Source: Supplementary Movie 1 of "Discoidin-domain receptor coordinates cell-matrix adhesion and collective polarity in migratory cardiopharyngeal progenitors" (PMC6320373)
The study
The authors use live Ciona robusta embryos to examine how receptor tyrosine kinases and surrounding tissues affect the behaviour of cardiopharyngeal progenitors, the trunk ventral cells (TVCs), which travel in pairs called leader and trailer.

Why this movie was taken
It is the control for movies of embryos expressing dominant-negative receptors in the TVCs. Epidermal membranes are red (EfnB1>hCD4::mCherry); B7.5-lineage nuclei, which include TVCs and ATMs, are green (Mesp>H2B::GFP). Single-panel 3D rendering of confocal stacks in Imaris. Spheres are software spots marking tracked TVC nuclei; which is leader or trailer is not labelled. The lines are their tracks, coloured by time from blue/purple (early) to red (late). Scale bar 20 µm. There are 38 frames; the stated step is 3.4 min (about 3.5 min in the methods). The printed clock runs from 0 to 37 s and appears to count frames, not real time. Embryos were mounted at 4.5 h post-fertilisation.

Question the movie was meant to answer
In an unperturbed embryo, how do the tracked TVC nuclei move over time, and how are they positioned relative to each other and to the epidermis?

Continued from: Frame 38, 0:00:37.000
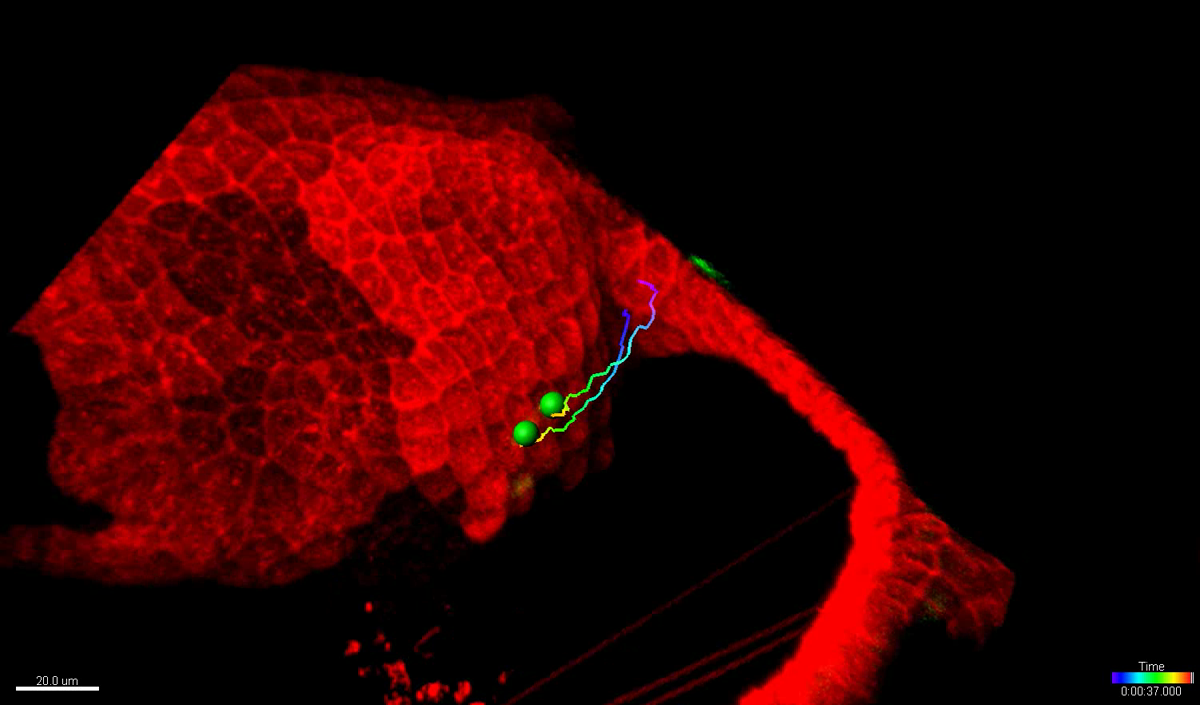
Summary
In *Ciona*, TVCs leave their ATM sisters and, from other work, crawl as a polarised pair between epidermis and trunk endoderm (PMC8700272). Times assume 3.4 min per clock count. At the start, both tracked TVC nuclei lie beside two probable ATMs at the trunk–tail junction. For about 17 min the front barely moves and the rear drifts tailward, while a wave of division converts the trunk epidermis, then the tail's, into smaller cells by about 34 min. Between about 17 and 34 min both TVCs begin directed migration, advancing 9–12 µm, mostly ventrally. By about 51 min their course turns forward and ventral. They continue more slowly until about 92 min. After a lurch, partly shared with the trunk, they make little visible progress from about 109 to 126 min, while the trunk rolls. Each nucleus ends about 37 µm from its start. The ATMs stay behind and move away with the bending tail. Between about 17 and 109 min the nuclei gain roughly 30–35 µm on the epidermis near them, favouring active crawling, although some ventral movement between 34 and 51 min is shared.

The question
The movie answers the question partly. The tracked nuclei move forward and ventrally together, keeping their front-to-rear order (0, 10, 18, 27, 37 s). Their projected spacing is usually 8–13 µm, briefly about 6.5, and starts and ends near 9. Their paths diverge: the rear nucleus runs dorsal to the front one's path from 18 s, and the front cell ends more ventral. This suggests a stable leader and trailer, although those identities are unlabelled. Both nuclei leave the junction and finish within the projected area of the ventral trunk epidermis. Depth beneath it, contact with it and cell shape cannot be judged. In the last 20 min the tracking spots hide the nuclei. One pair in one embryo does not establish typical behaviour.

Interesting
First, the trunk epidermis divides just before and as the TVCs set off (5, 10 s). Division could soften or reshape the sheet they move beneath, or the two events may simply share a developmental clock. Confidence in the divisions is high, in any link low. Blocking epidermal division while tracking TVCs would test it.

Second, CD4::mCherry threads join the tail epidermis to beaded deposits and lengthen as the tail bends (18, 27 s). The beads turn as one array at about 3° per frame, much as the imaged volume's edges later do, so they are probably stuck to a fixed surface while the view follows the trunk. Confidence that the threads are passive membrane tethers is moderate to high; similar threads occur in several of the study's other embryos. Changing the substrate and cutting threads would help.

Third, a sharp border between bright and dim trunk epidermis persists from the start to 37 s, through the division wave, so cells mix little across it. Bright and dim domains lie in different places in the study's other embryos, favouring mosaic transgene inheritance over regional EfnB1 promoter activity. Confidence is moderate. A second epidermal reporter on a separate plasmid, and photoconverted clones, would separate these explanations.

